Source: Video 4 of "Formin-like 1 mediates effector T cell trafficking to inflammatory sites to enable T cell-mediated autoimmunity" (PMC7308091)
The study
The authors made a germline FMNL1 knockout mouse and test what this formin, which nucleates and elongates linear actin filaments, does in T cell migration, including movement through confined spaces.

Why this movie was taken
It is the knockout example, paired with a control LifeAct-GFP cell in Video 3. Ex vivo activated mouse T cells from FMNL1 KO/LifeAct-GFP mice were loaded into PDMS microchannels (8 or 12 µm wide; which one is not stated here) with 3 µm constrictions, with CXCL10 in the side ports, and imaged at 37°C on a spinning-disk confocal. Top panel: LifeAct-GFP (green, F-actin) and Hoechst (blue, DNA/nucleus) over brightfield (gray), where the channel walls and narrow constriction are visible. Bottom panel: the LifeAct-GFP signal alone in pseudocolor, on brightfield; no color key is given. One image every 30 s; printed clock (min:s) runs from 24:00 to 44:30. No scale bar in the frames.

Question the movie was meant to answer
How does a T cell lacking FMNL1 behave in a channel with a constriction, and where is its F-actin relative to the nucleus over time?

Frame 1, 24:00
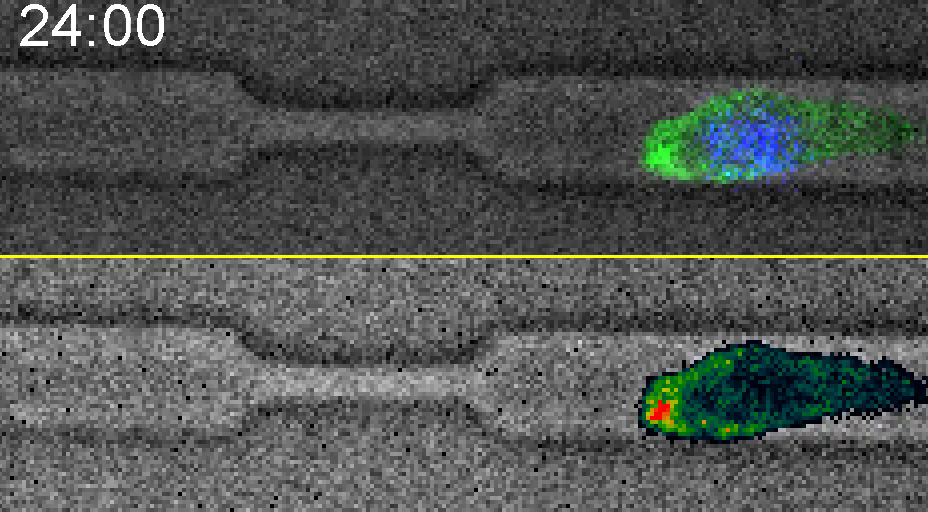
An activated T cell crawls by amoeboid migration: in T cells generally, actin polymerisation pushes the front outward while myosin-driven contraction of the cortex squeezes the back forward, so a confined cell can advance with little adhesion. The nucleus is its largest and stiffest organelle, and a 3 µm gap is narrower than the resting nucleus, so both cortex and nucleus must deform to pass. Formins such as FMNL1 build linear filaments that could supply force for this step, perhaps by pushing on the nucleus from behind. This cell lacks FMNL1, while Arp2/3 and other formins should still make actin, so the test is whether the remaining network can get the nucleus through.

For now the cell lies in the wide channel, short of the constriction and not yet squeezed by it. It is already polarised: LifeAct-GFP peaks in the blunt end facing the constriction and continues as a weaker cortical rim along the sides, while the opposite end tapers into a dim tail. The Hoechst-stained nucleus sits mid-cell, behind that F-actin cap, with no comparable enrichment on its far side. The cap is probably the leading edge and the taper a uropod, but one frame cannot establish direction of travel.

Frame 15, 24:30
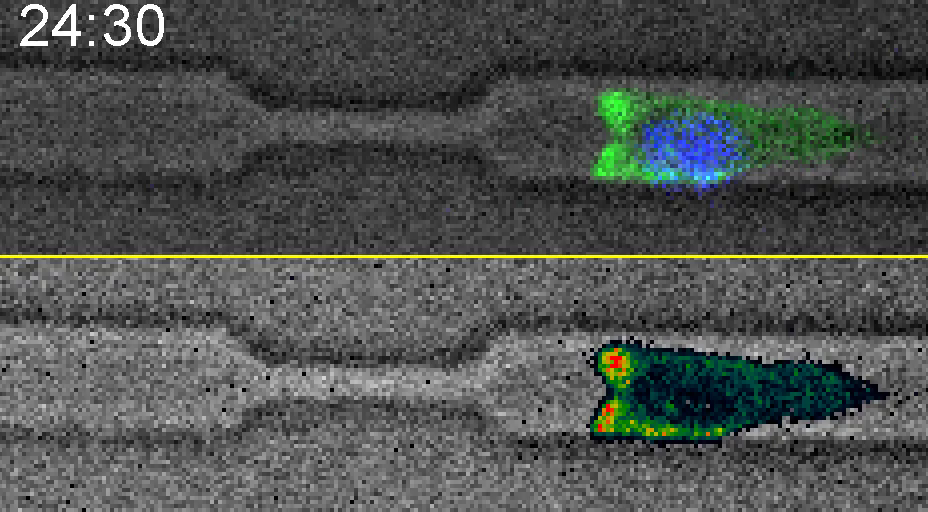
The knockout cell is crawling toward the constriction, which settles the direction left open before: the F-actin-rich end is the leading edge and the dim taper is the trailing uropod. Taking the gap as 3 µm, the front advances roughly 3 to 4 µm in 30 s. The nucleus keeps pace and the tail is drawn in behind, so protrusion, nuclear transport and rear retraction are coupled here without FMNL1.

The leading edge has also remodelled. The single cap is now two F-actin-rich lobes, one near each side wall, with a notch between them, and LifeAct-GFP extends back along one wall beside the nucleus. Polymerisation has probably split into two competing protrusions, perhaps built by Arp2/3, which generates branched actin at T cell fronts. Wall contact may favour them, but the frames cannot show cause.

F-actin behind the nucleus stays low. Because the nucleus is not yet in the gap, this does not test a need for rear pushing.

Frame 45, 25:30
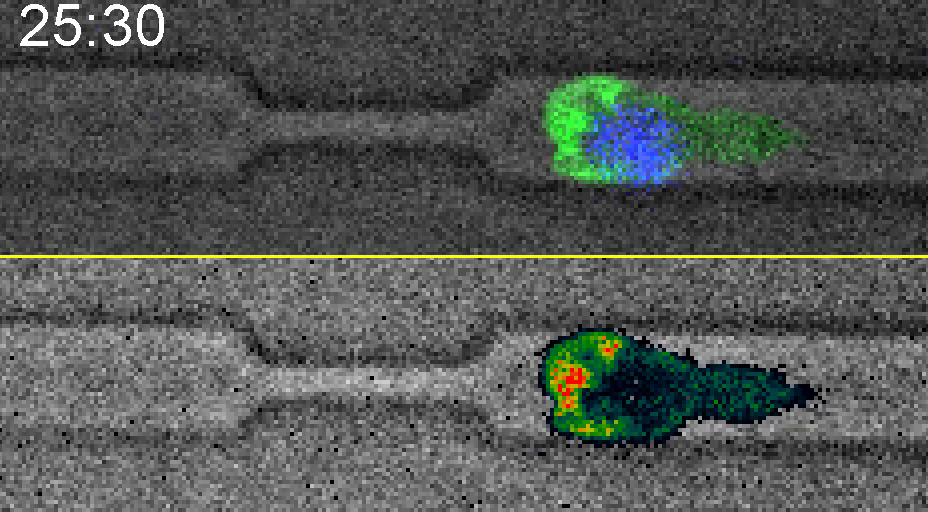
The knockout cell heals its split front and rounds up as it nears the constriction. The notch between the two wall-side lobes fills first, while their tips barely advance, giving one broad F-actin cap ahead of the nucleus; the front then moves faster. So the lobes merged rather than one winning, which weakens my earlier idea of competing protrusions. By 25:30 the cap is lopsided, with its strongest LifeAct-GFP toward one wall and weaker patches at both flanks. Polymerisation sites are probably being rearranged within about 30 s, without FMNL1.

Taking the gap as 3 µm, the front gains about 3.5 µm in the minute, the nucleus about 4 µm and the tail tip about 5 µm, so the cell shortens. A waist appears behind the nucleus, setting off the uropod. Actomyosin contraction there is plausible, but myosin is not labelled and LifeAct-GFP stays low behind the nucleus. The nucleus is still in the wide channel and unsqueezed.

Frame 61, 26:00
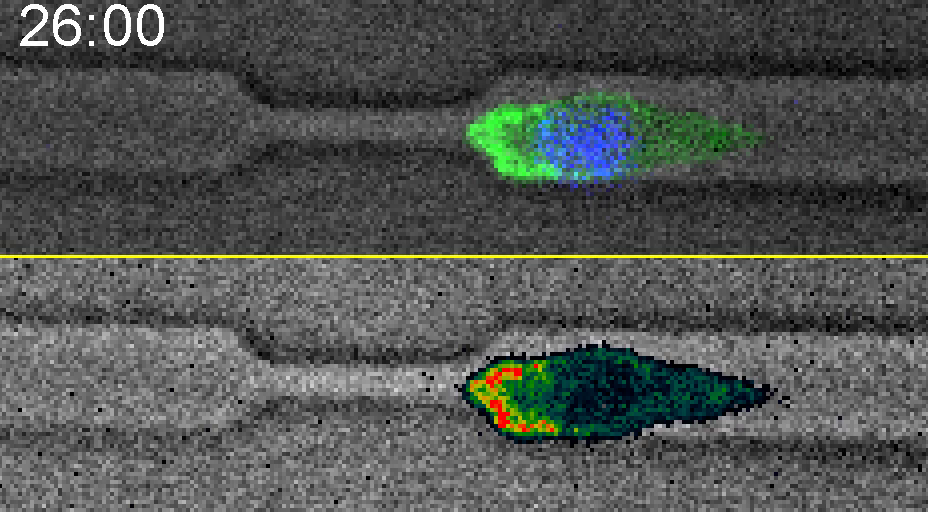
The knockout cell's leading edge has reached the mouth of the constriction and reshaped from a broad cap into a wedge, its tip at the entrance. LifeAct-GFP, patchy at 25:30, now forms a V along both flanks of the wedge. F-actin therefore concentrates where the front meets or nears the narrowing walls, and its network reorganises within 30 s without FMNL1. Whether confinement moulds the front or polymerisation steers it toward the opening, perhaps guided by CXCL10, is unresolved.

Taking the gap as 3 µm, the front advances about 6 µm, its fastest step so far, against about 4 µm for the nucleus and 3 µm for the tail tip. The cell lengthens again, with more cytoplasm ahead of the nucleus. The waist behind the nucleus smooths out, so any contraction there was brief, or the waist was only a passing shape change.

The nucleus remains in the wide channel without clear deformation, and F-actin behind it stays low. The front is exploring the gap before the nucleus is challenged.

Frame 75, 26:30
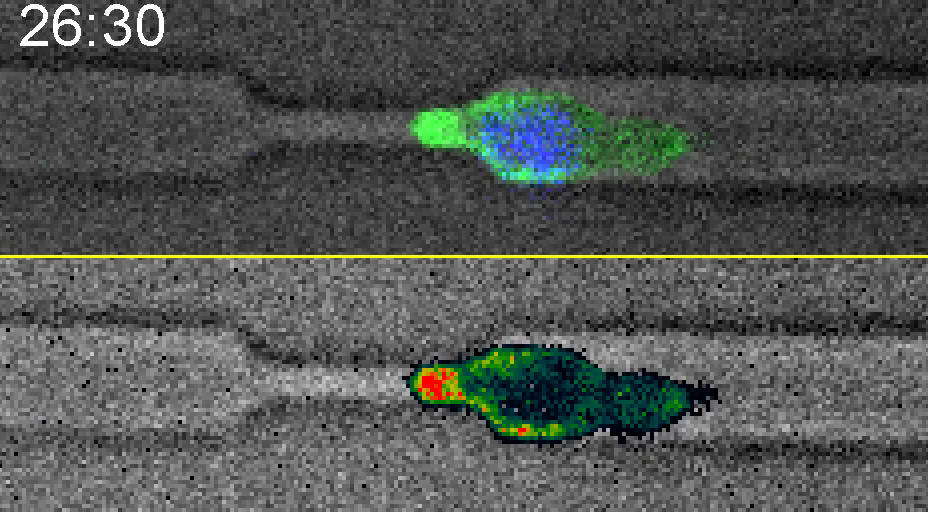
The knockout cell pushes its first protrusion into the constriction: a blunt lobe now fills the width of the gap, and the strongest LifeAct-GFP is packed inside it. The V-shaped front network has thus resolved into this lobe plus weaker cortical patches on both flanks beside the nucleus. Those patches lie close to where the arms of the V were along the channel, so F-actin may be held against the walls while the cell slides past, though fresh assembly there would look the same. FMNL1 is evidently not required to start entry.

Taking the gap as 3 µm, front and nucleus each advance about 4 µm and the tail at least as far, so the whole cell moves together. The nucleus reaches the funnel just behind the lobe, still wide. The waist behind it returns, setting off a rounder uropod; recurring contraction is plausible. F-actin directly behind the nucleus stays low, with only a slight rise at the tail tip.

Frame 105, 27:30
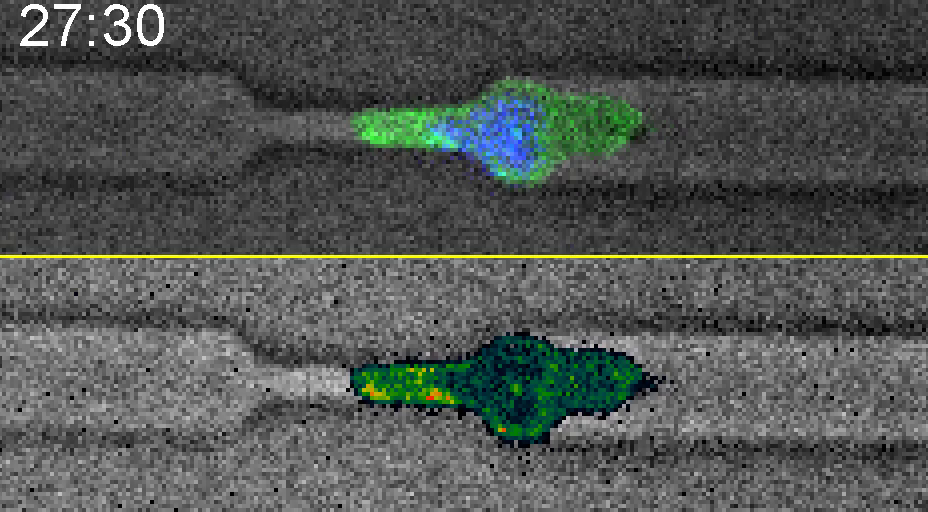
The knockout cell's nucleus now begins to deform: by 27:30 it has a narrow beak inside the constriction, while its wide bulk remains in the funnel. The cell body bulges sideways around it, as expected if the rear keeps advancing against a resisting nucleus. So FMNL1 is not strictly needed to start squeezing the nucleus; whether it can finish is untested.

The advance was uneven. Taking the gap as 3 µm, the front gained only about 1 µm by 27:00 as the intense F-actin plug inside the lobe dispersed, then about 3 µm more as the protrusion lengthened. Its F-actin is now weaker and patchy, including a patch beside the nuclear beak. Net disassembly, or spreading of the network into a longer lobe, could explain this.

The tail closes about 4 µm, mostly in the second half, and the uropod fills out. LifeAct-GFP rises slightly and diffusely there without a distinct band behind the nucleus, so contraction or pressure may help push, and pulling from the front remains possible.

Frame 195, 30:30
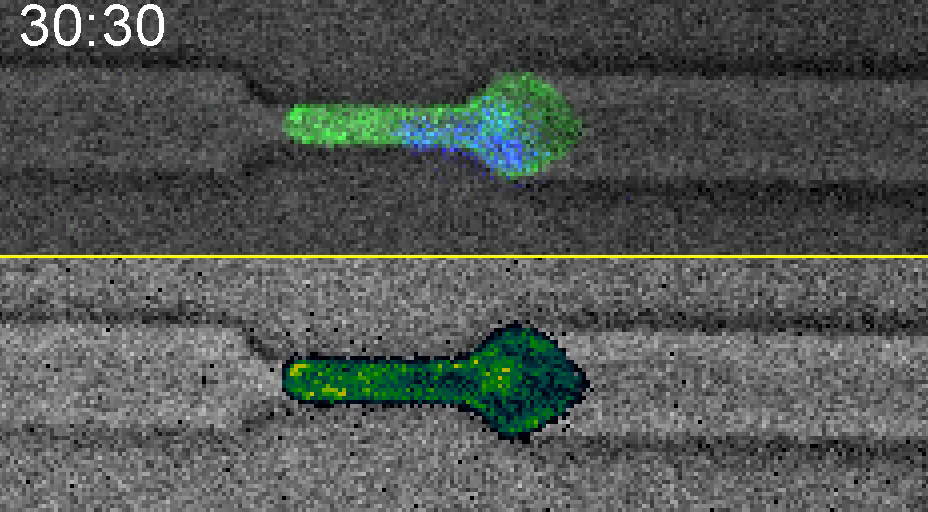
The knockout cell drives its nucleus at the constriction in repeated strokes but does not get it through. Taking the gap as 3 µm, the protrusion slips back nearly 3 µm by 28:00, re-extends nearly 5 µm by 29:00, slips back more than 3 µm by 29:30, then surges over 5 µm by 30:00 and ends near the far exit. The nuclear beak follows every stroke, retreating about 2 to 3 µm within 30 s at each slip, so front and nucleus are mechanically coupled, or share the same pressure and recoil. The beak lengthens about 2 to 3 µm overall while the nuclear rear barely moves, so the nucleus elongates rather than translates.

F-actin at the tip tends to compact when the lobe shortens and thin when it extends. LifeAct-GFP summed ahead of the nucleus nevertheless ends about 40% higher, so spreading alone is not enough: the longer lobe also gains filaments, or cytoplasm carrying unbound probe. A patch overlapping the nuclear bulk at 30:30 may be cortical.

The tail closes about 5 µm, moving up during extensions and stalling during slips, and the rear becomes a rounded bulb. Rear contraction could drive cytoplasm past the nucleus into the front, but LifeAct-GFP behind the nucleus shows only shifting cortical patches and no lasting enrichment.

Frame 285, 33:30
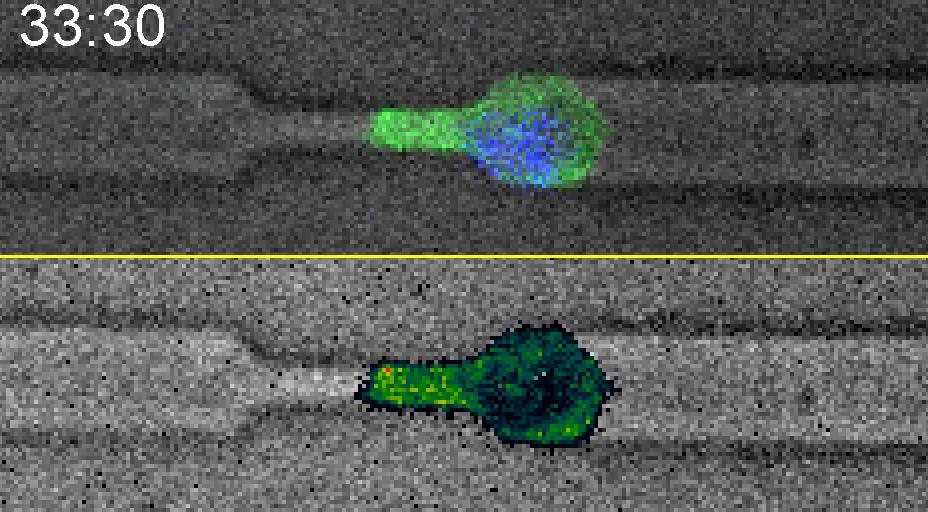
The knockout cell fails this attempt: its nucleus backs out of the constriction in steps and becomes rounder in the funnel. Taking the gap as 3 µm, the nuclear beak withdraws over 3 µm by 32:00, then holds while the front re-extends, and loses about 2 µm more in the last 30 s as the protrusion shortens. Only in that last step does the tail move back nearly 2 µm, so cytoplasm probably flows into the rear bulb then. A stretched nucleus should recoil once pushing or pulling weakens. Withdrawal over three minutes, slower than the 30 s slips seen earlier, suggests that fading load sets the pace, though active withdrawal is possible.

The front retreats about 3 µm by 31:30, re-extends nearly 2 µm by 32:30, then loses about 4 µm more. The beak does not clearly follow that re-extension, so coupling between front and nucleus is looser here than in the earlier strokes.

An F-actin focus over the nuclear neck at 31:00 and a patch on the wall beside the nucleus at 31:00 to 31:30 soon fade. In dendritic cells, Arp2/3-built actin around the nucleus aids passage [PMC4796365]; this focus could be perinuclear or overlying cortex, and the beak retreats regardless. F-actin otherwise stays strongest ahead of the nucleus, with wall-side patches near the tip and close to the nucleus as the front re-extends, which local assembly or contraction could explain. Behind the nucleus, a modest one-sided cortical arc at 33:30 accompanies no advance. Without FMNL1 the cell still protrudes, but here it does not hold its nucleus in the gap.

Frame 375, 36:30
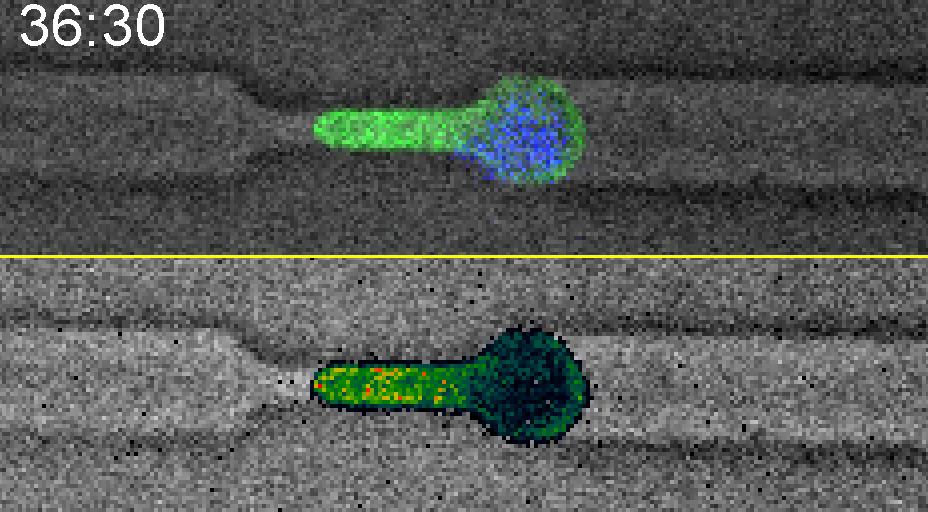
The knockout cell builds F-actin at its rear, briefly swaps its polarity from front to back, then tries the gap again. Taking the gap as 3 µm, the front first advances about 3 µm by 34:30, with the nuclear tip only nosing into the mouth. During that advance a small F-actin-bearing spur juts from the rear along one wall at 34:00 and is gone by 34:30, leaving a thin cortical arc. By 35:30 the front has retracted about 5 µm, the nucleus has lost its nose and backed up, and the rear bulges back over 1 µm under an intense, lopsided cortical crescent of LifeAct-GFP. This is the first strong F-actin behind the nucleus, so lacking FMNL1 does not abolish rear assembly.

By 36:00 the crescent has faded to a faint rim, F-actin is back at the front, and the protrusion has regrown about 4 µm, then 2 µm more by 36:30. The crescent could be a short-lived reversed front, which fits the bulging rear and the earlier spur, or a cortex that then contracted and drove cytoplasm forward. Either way, the nuclear bulk stays in the funnel: protrusion restarts readily, while nuclear entry does not follow.

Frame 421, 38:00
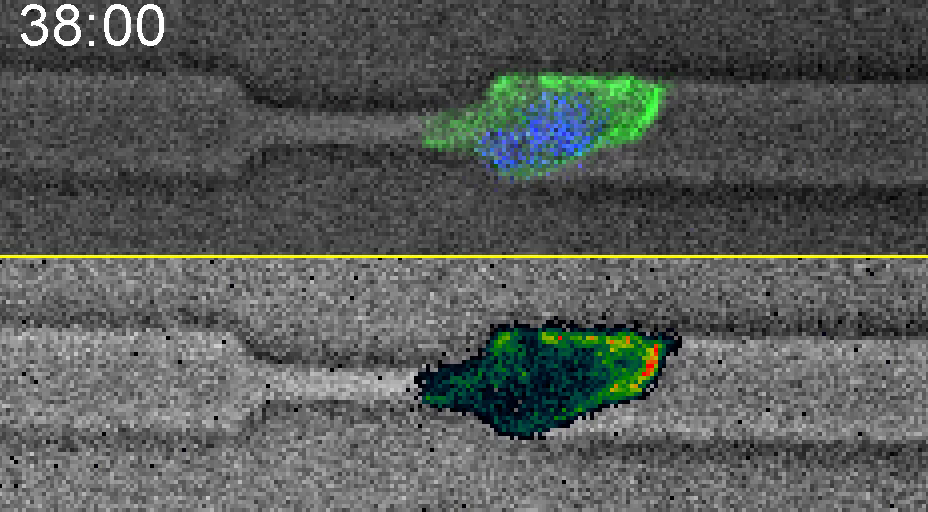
The knockout cell begins to reverse polarity: the protrusion in the gap shrinks to a stub while a new front grows on the far side of the nucleus. Taking the gap as 3 µm, the old front retracts about 6 µm by 37:00, while a pointed corner emerges at the rear along one wall and F-actin concentrates along that wall beside the nucleus. By 37:30 the corner is a broad lobe with intense LifeAct-GFP, and by 38:00 F-actin lines its advancing edge while the old protrusion is dim but still in the gap mouth. The new end has advanced about 6 µm.

The nucleus leans and elongates toward this lobe, its bulk shifting only about 2 µm, so it lags the change in actin polarity. Polymerisation probably drives the new front, perhaps helped by cytoplasm squeezed from the collapsing protrusion. This favours reading the 35:30 crescent as an earlier, aborted reversal. F-actin behind the nucleus here accompanies retreat rather than pushing the nucleus into the gap.

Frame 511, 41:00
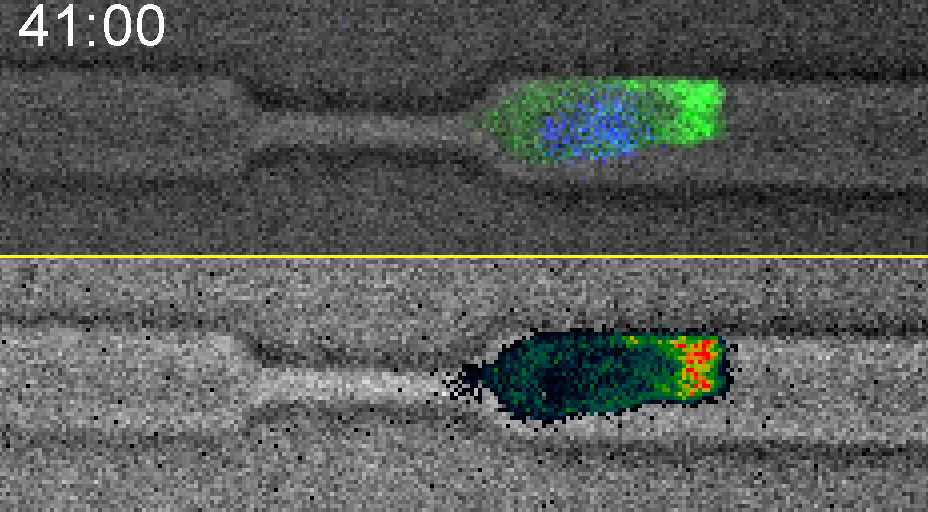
The knockout cell settles its reversal only after a tug-of-war between two fronts. At 38:30 the protrusion in the gap regrows about 3 µm (taking the gap as 3 µm), with F-actin returning to its tip, while the new front draws back about 2 µm and dims. By 39:00 F-actin is stronger at the far end again, and by 39:30 the gap protrusion has collapsed while the opposite end surges about 4 µm as a narrow, F-actin-rich point. Shared actin components, membrane tension or displaced cytoplasm could explain this seesaw.

By 41:00 the point has widened into a blunt cap holding the strongest LifeAct-GFP, and the end at the gap is a dim taper, probably the new uropod. LifeAct-GFP along one wall persists while shifting toward the front, perhaps supplying traction.

The nucleus follows mainly after 39:00, moving roughly 5 µm away from the constriction, behind the F-actin. Without FMNL1, this cell repolarises and moves its nucleus readily in the open channel.

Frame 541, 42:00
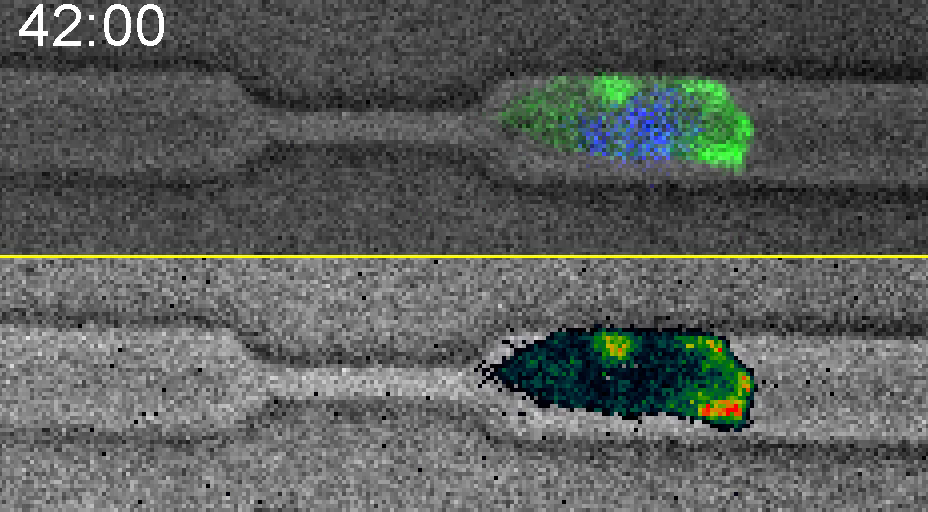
The knockout cell consolidates its reversed polarity and crawls away from the constriction while its leading edge keeps remodelling. The blunt F-actin cap first becomes a wedge, with LifeAct-GFP along both flanks, then by 42:00 a broad rim whose strongest patch has moved to the corner nearer the opposite wall. Polymerisation is probably shifting between sites at the front. Because this wedge forms in the wide channel, the similar V at 26:00 need not have been moulded by the narrowing walls.

Taking the gap as 3 µm, the front gains only about 2 µm, slowing in the second half, while the nucleus moves about 3 µm and so closes on the front. The dim tail draws back about 2 µm, mostly in the second half, but its tip is still at the constriction mouth at 42:00. Partial retraction of the tail may let the nucleus catch up, with F-actin still low at the rear.

By 42:00 a compact F-actin patch lies along one wall beside the nucleus's rear half. It could be local assembly or contracted cortex; no protrusion grows from it yet.

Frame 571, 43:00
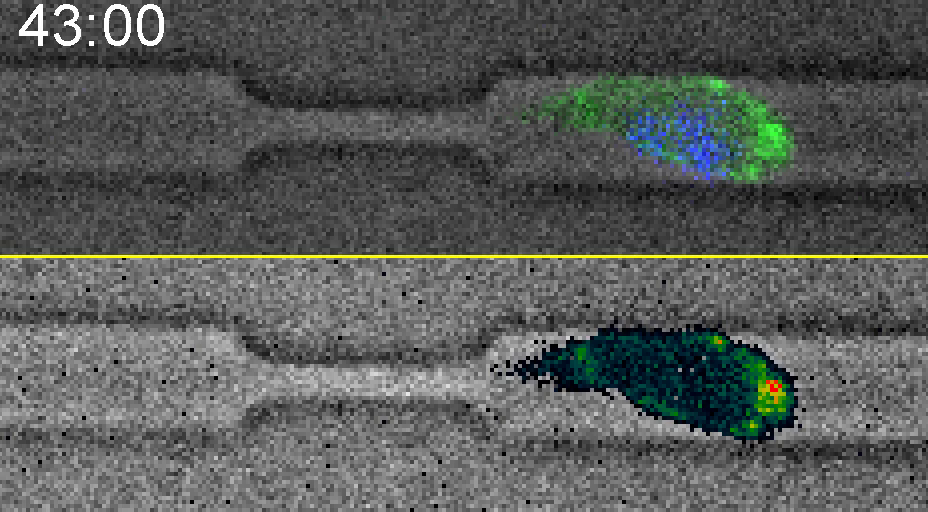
The knockout cell's retreat proceeds as a pause followed by a surge that frees its tail from the constriction mouth. By 42:30 the leading edge has stalled and the nucleus has slipped back about 1 µm (taking the gap as 3 µm). The rear fills out at the mouth and an indentation forms just behind the F-actin cap. Cytoplasm has probably shifted rearward, perhaps through contraction at that neck, though myosin is not labelled. LifeAct-GFP meanwhile merges into a continuous band across the front, so F-actin enrichment there does not by itself mean advance.

By 43:00 the front has moved over 3 µm and the nucleus more than 4 µm, the rear has narrowed to a thin tail that draws about 3 µm away and clears the mouth, and F-actin has condensed to a focus at the rounded tip. A held tail followed by its release would fit the pause and surge. Rear squeezing could help drive this, but only a weak patch marks the tail base, leaving pulling from the front possible.

The wall-side patch beside the nucleus dispersed by 42:30 without forming a protrusion, so it was transient and not a third front.

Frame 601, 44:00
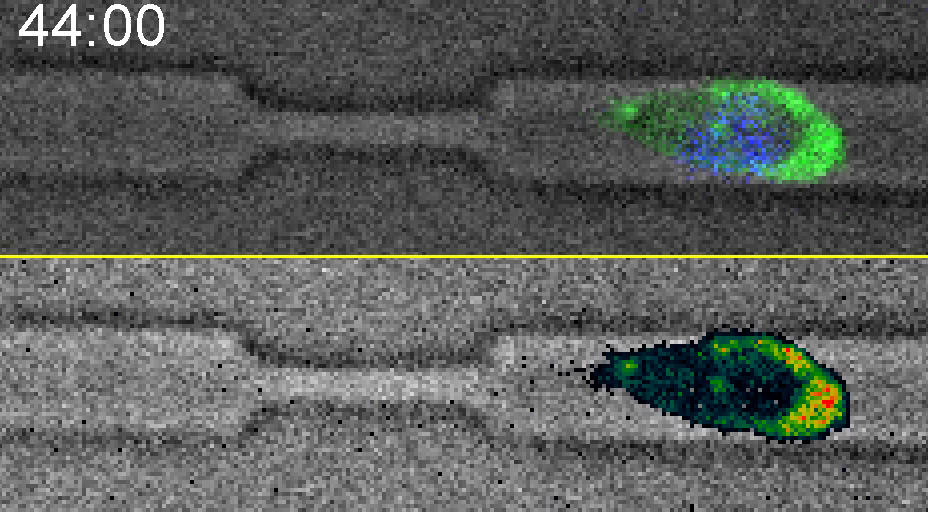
The knockout cell draws in its tail first and then surges at the front, still crawling away from the constriction. By 43:30 the thin tail has shortened by about 3 to 4 µm (taking the gap as 3 µm), while the nucleus and front each gain only a little over 1 µm. The leading edge has meanwhile split into an intense F-actin crescent near one wall and a weaker lobe along the other, with a notch between them.

By 44:00 the notch has filled into a broad, thick F-actin cap and the front has gained about 3 µm, with the nucleus following. This repeats the split and healing seen before entry, so that remodelling needs neither FMNL1 nor an approaching constriction. Renewed polymerisation between the lobes probably fills the notch; cytoplasm displaced by tail retraction may help.

Only a small F-actin focus marks the tail. A compact spot overlapping the nucleus is probably overlying cortex, and it weakens by 44:00. F-actin thus leads the nucleus, with no sustained band behind it.

